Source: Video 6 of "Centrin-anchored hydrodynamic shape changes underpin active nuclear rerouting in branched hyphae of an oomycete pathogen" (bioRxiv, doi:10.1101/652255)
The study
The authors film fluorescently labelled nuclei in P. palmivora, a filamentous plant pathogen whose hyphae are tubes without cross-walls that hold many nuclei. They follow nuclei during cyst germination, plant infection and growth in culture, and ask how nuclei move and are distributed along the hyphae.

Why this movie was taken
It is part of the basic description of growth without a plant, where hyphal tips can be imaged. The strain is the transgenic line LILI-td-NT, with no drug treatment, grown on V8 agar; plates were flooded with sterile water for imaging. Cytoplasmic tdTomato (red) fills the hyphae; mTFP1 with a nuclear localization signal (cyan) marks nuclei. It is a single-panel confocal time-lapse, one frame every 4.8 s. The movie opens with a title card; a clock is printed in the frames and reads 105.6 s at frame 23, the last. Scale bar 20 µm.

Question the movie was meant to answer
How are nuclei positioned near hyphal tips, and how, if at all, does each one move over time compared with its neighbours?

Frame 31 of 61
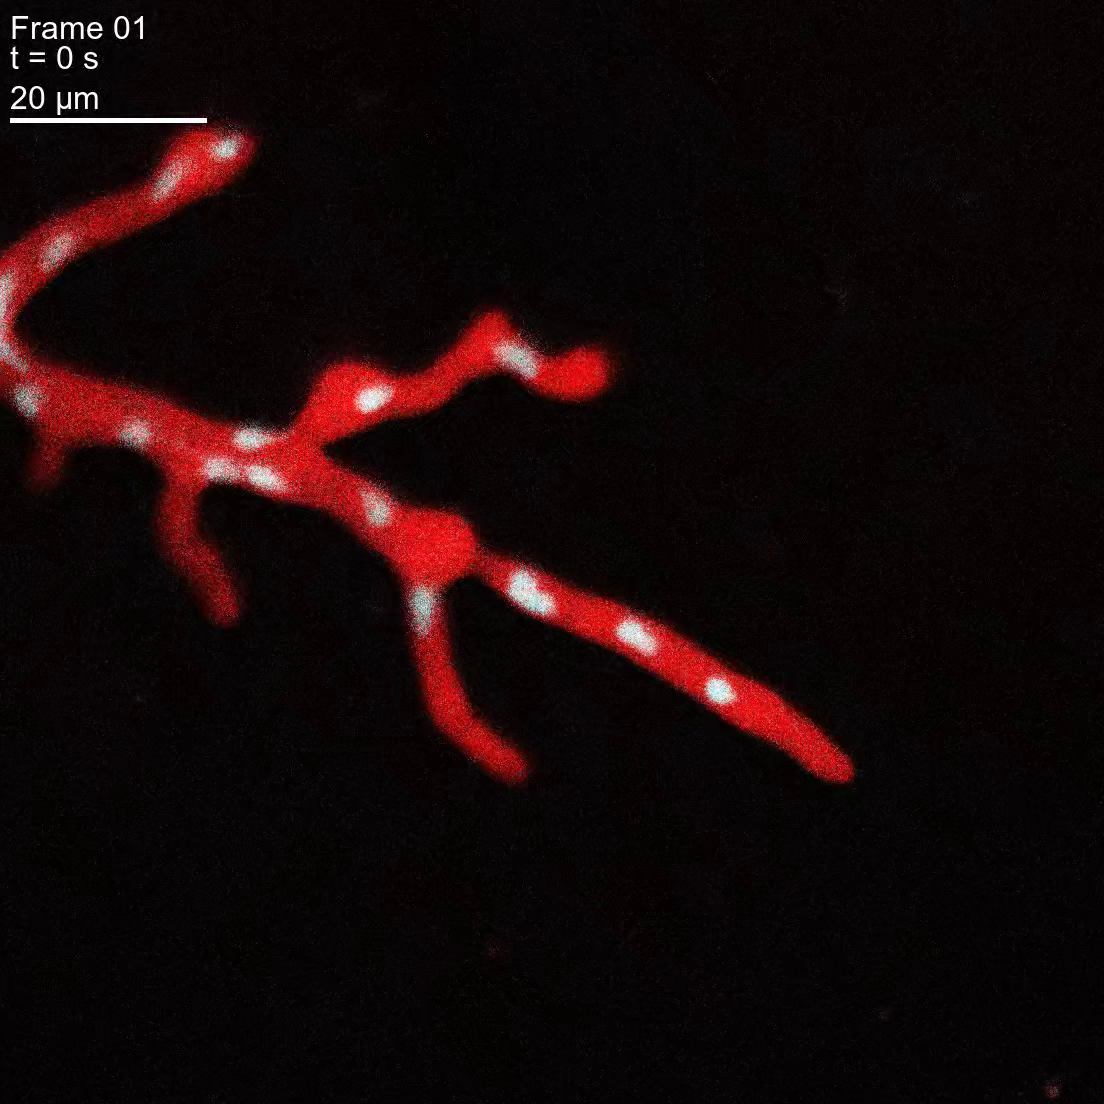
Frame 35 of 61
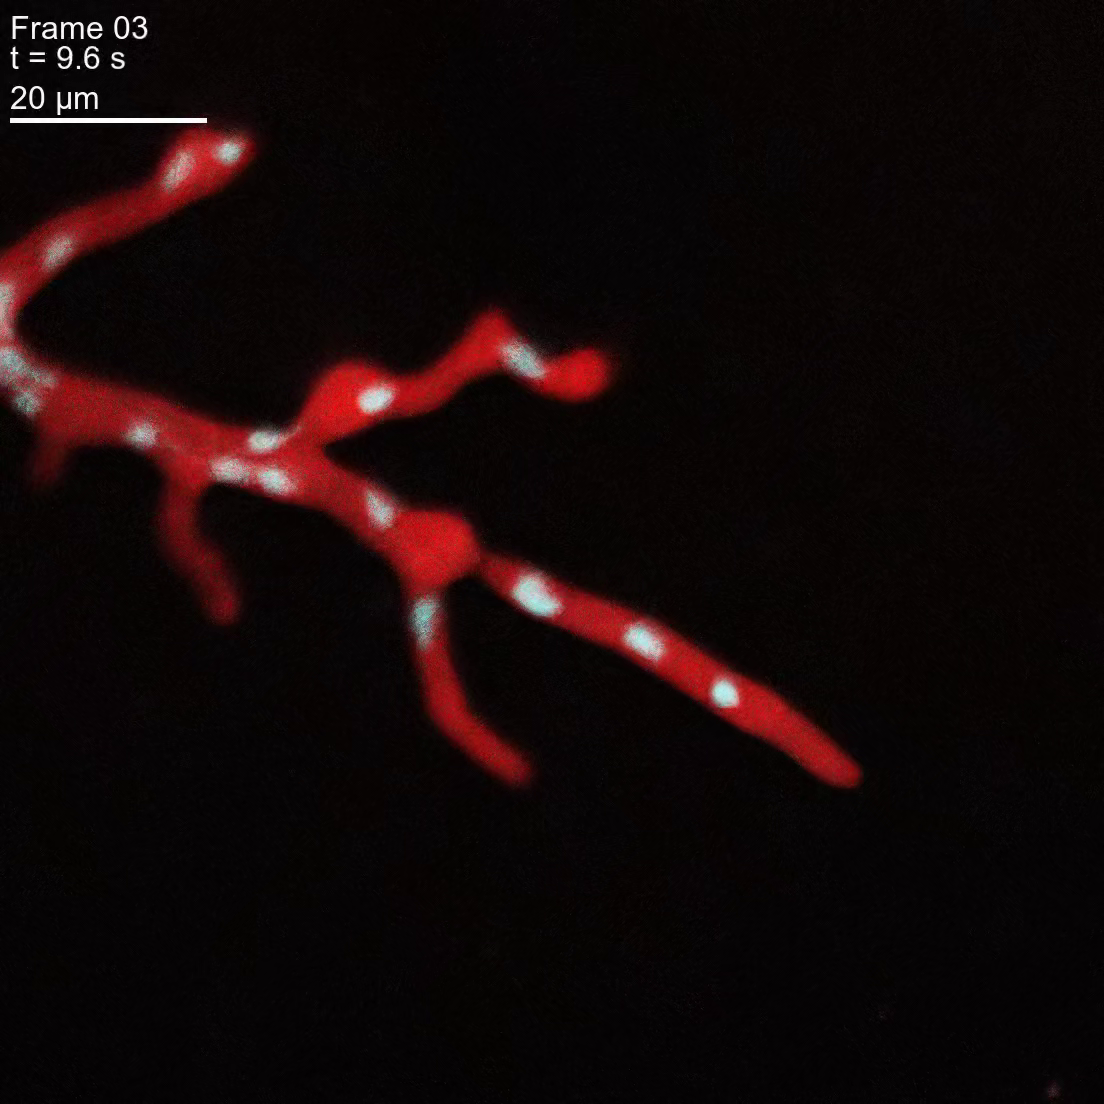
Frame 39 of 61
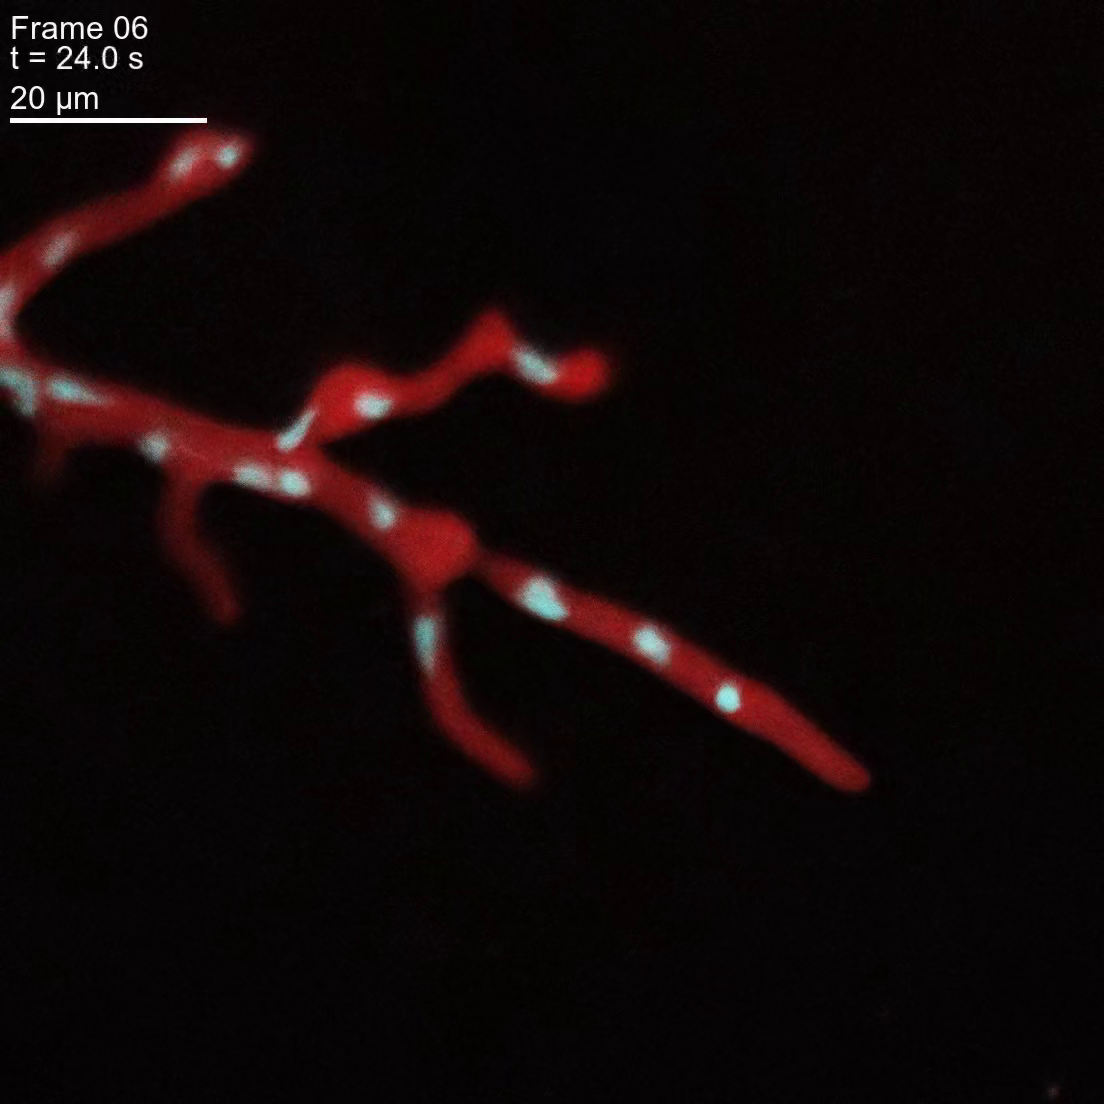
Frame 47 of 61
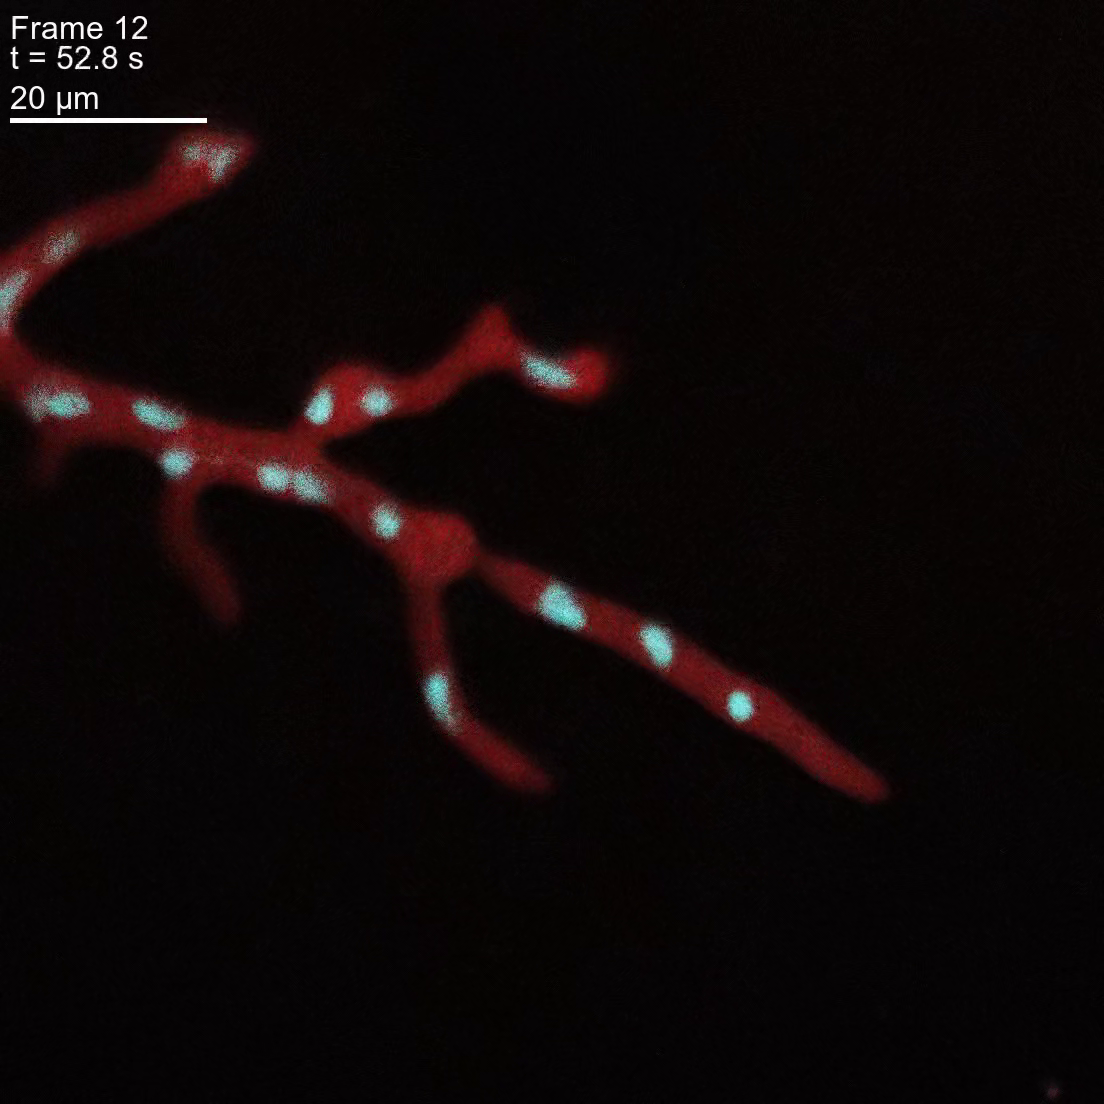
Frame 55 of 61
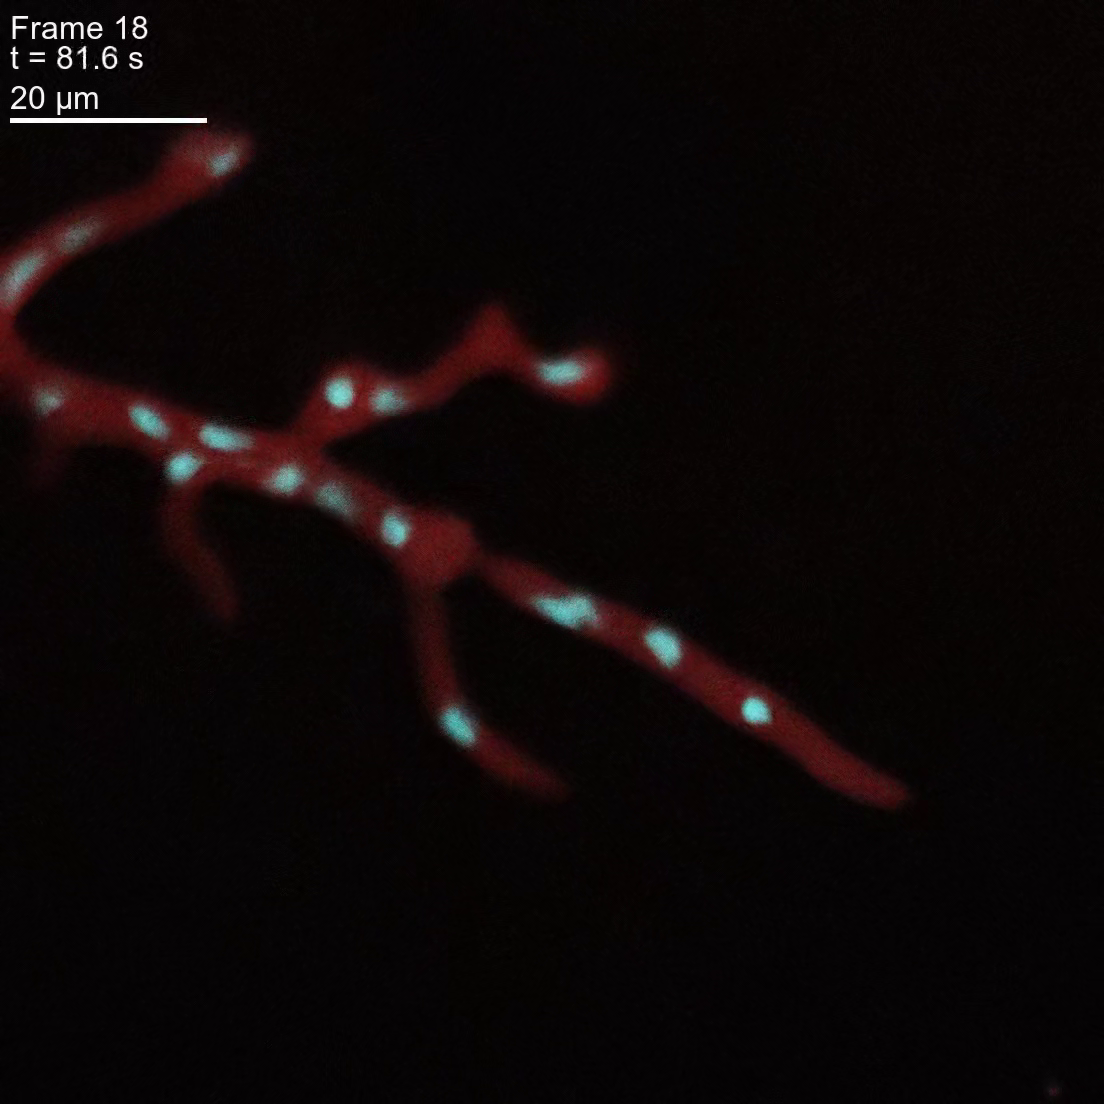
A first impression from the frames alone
A nucleus enters a branch by a thin leading extension, stretches into a spindle, then rounds up. A thin mTFP1 process points into the branch, thickens as the rear body narrows, and the whole nucleus then passes through and becomes oval and later round. The nucleus just ahead makes no progress during the crossing, so shared flow explains it poorly. Inference: force is applied at the leading end and the envelope deforms reversibly within tens of seconds. Squeezing at the junction could contribute, but fast trunk nuclei also taper outside any visible constriction and lose most of that taper as they slow.

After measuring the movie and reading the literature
Nucleus stretches nose-first into a side branch
One nucleus in a Phytophthora hypha reaches into a side branch with a thin leading extension, follows it through the junction and becomes round again within about a minute; the source paper already describes this behaviour and tracks this very nucleus.

Phytophthora hyphae are open tubes in which many nuclei share one cytoplasm. The reader claimed that one nucleus enters a side branch behind a thin leading extension, stretches, and rounds up. For this one nucleus the pixels bear it out. The cause, however, was not imaged here: no centrosome, microtubule, force or flow marker exists in this movie.

The thin process is visible at time zero, while the nucleus is still in the trunk; it bends into the branch, thickens, and the body follows. Length rises from 4.5 to 5.9 µm and falls to 3.3 µm, as aspect ratio goes from about 1.9 to 3.0 to 1.1. Total signal is nearly constant during the crossing, so the thread is not a second nucleus. The tip slows first and the rear closes on it.

That net flow is a poor explanation is supported for the crossing itself. Over 48 s this nucleus moved about 7.7 µm while the one ahead made no forward progress, and branch area stayed flat where plug flow would add about a fifth of the volume. Afterwards the branch gained about 8% in area and the nucleus ahead advanced 0.9 µm, so late inflow is possible. Streaming with return flow is not excluded. Squeezing is weak: the visible neck is about 4 µm wide, and nuclei N7 and N3 elongate elsewhere and relax as they slow.

Force at the leading end is inferred from other nuclei in the source paper: a centrosome protein at the tip of stretched nuclei, and fewer stretched nuclei under benomyl, which my segmentation agrees with. A nucleus in Video 9 moves with that protein trailing, so shape alone cannot locate it.

Repeats are limited. The one complete entry here and two highlighted in Video 7 show a leading thread. At least three entries in Video 5 do not. A thread is therefore one way into a branch, not the only way.

The paper already reports this. Figure 3G-H labels this nucleus N5 and plots its track; Figure 4C shows three such branch entries among 70 nuclei; Figure 8B draws the model. The journal version agrees. What remains is N5's frame-by-frame shape and one detail: it entered a branch with a nucleus only 13 µm ahead, against 34-35 µm gaps in the paper's analysed cases. One event cannot show that depletion is unnecessary. Figure 4's caption credits Video 6, but its 224 s clock exceeds this 105.6 s movie.

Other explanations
1. Separate out-of-focus nucleus: about 2%. Continuous thread, nearly constant signal.
2. Squeezing at a constriction: about 7%. For: greatest slimness coincides with the neck. Against: extension already present in the open trunk; visible neck about 4 µm; N7 and N3 elongate elsewhere and relax as they slow. Neck depth unmeasured.
3. Net plug flow into the branch during the crossing: about 4%.
4. Streaming along one wall with return flow, or shear at the junction: about 15%. Constant area cannot exclude it; the Video 5 entries without thread, all in one direction, look like passive entry, which shows flow can deliver nuclei (inference).
5. Pushing from behind: about 2% alone; does not make a thin leading process.

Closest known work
PMC6775453 (opened in passages): journal version of the source, mBio 2019. Same: stretched leading end, entry into branches, later rounding, leading centrosome, benomyl sensitivity, and this movie's N1-N7 speeds. Differs: no frame-by-frame shape of N5; its analysed examples moved to 34-35 µm nucleus-free segments. Left as new: only the numbers for N5 and the 13 µm gap. Not opened, abstracts only: PMC1993828 (yeast envelope shaped by intranuclear microtubules), PMC4490570 (lamin-free nuclei deform under force), PMC7255844 (worm nuclei through a true constriction).

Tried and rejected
Second nucleus. Frame repeats. Squeezing. Plug flow by area balance. The 13% tip columns of a check merged with the nucleus ahead and were replaced by a check. First benomyl comparison had unequal pixel sizes; repeated with DMSO downsampled, but different fields, and nuclei not checked one by one. My earlier statement that Video 5 repeats the behaviour is withdrawn: the close view shows no leading thread there. Video 9 crop cut off most nuclei; only one was readable throughout.

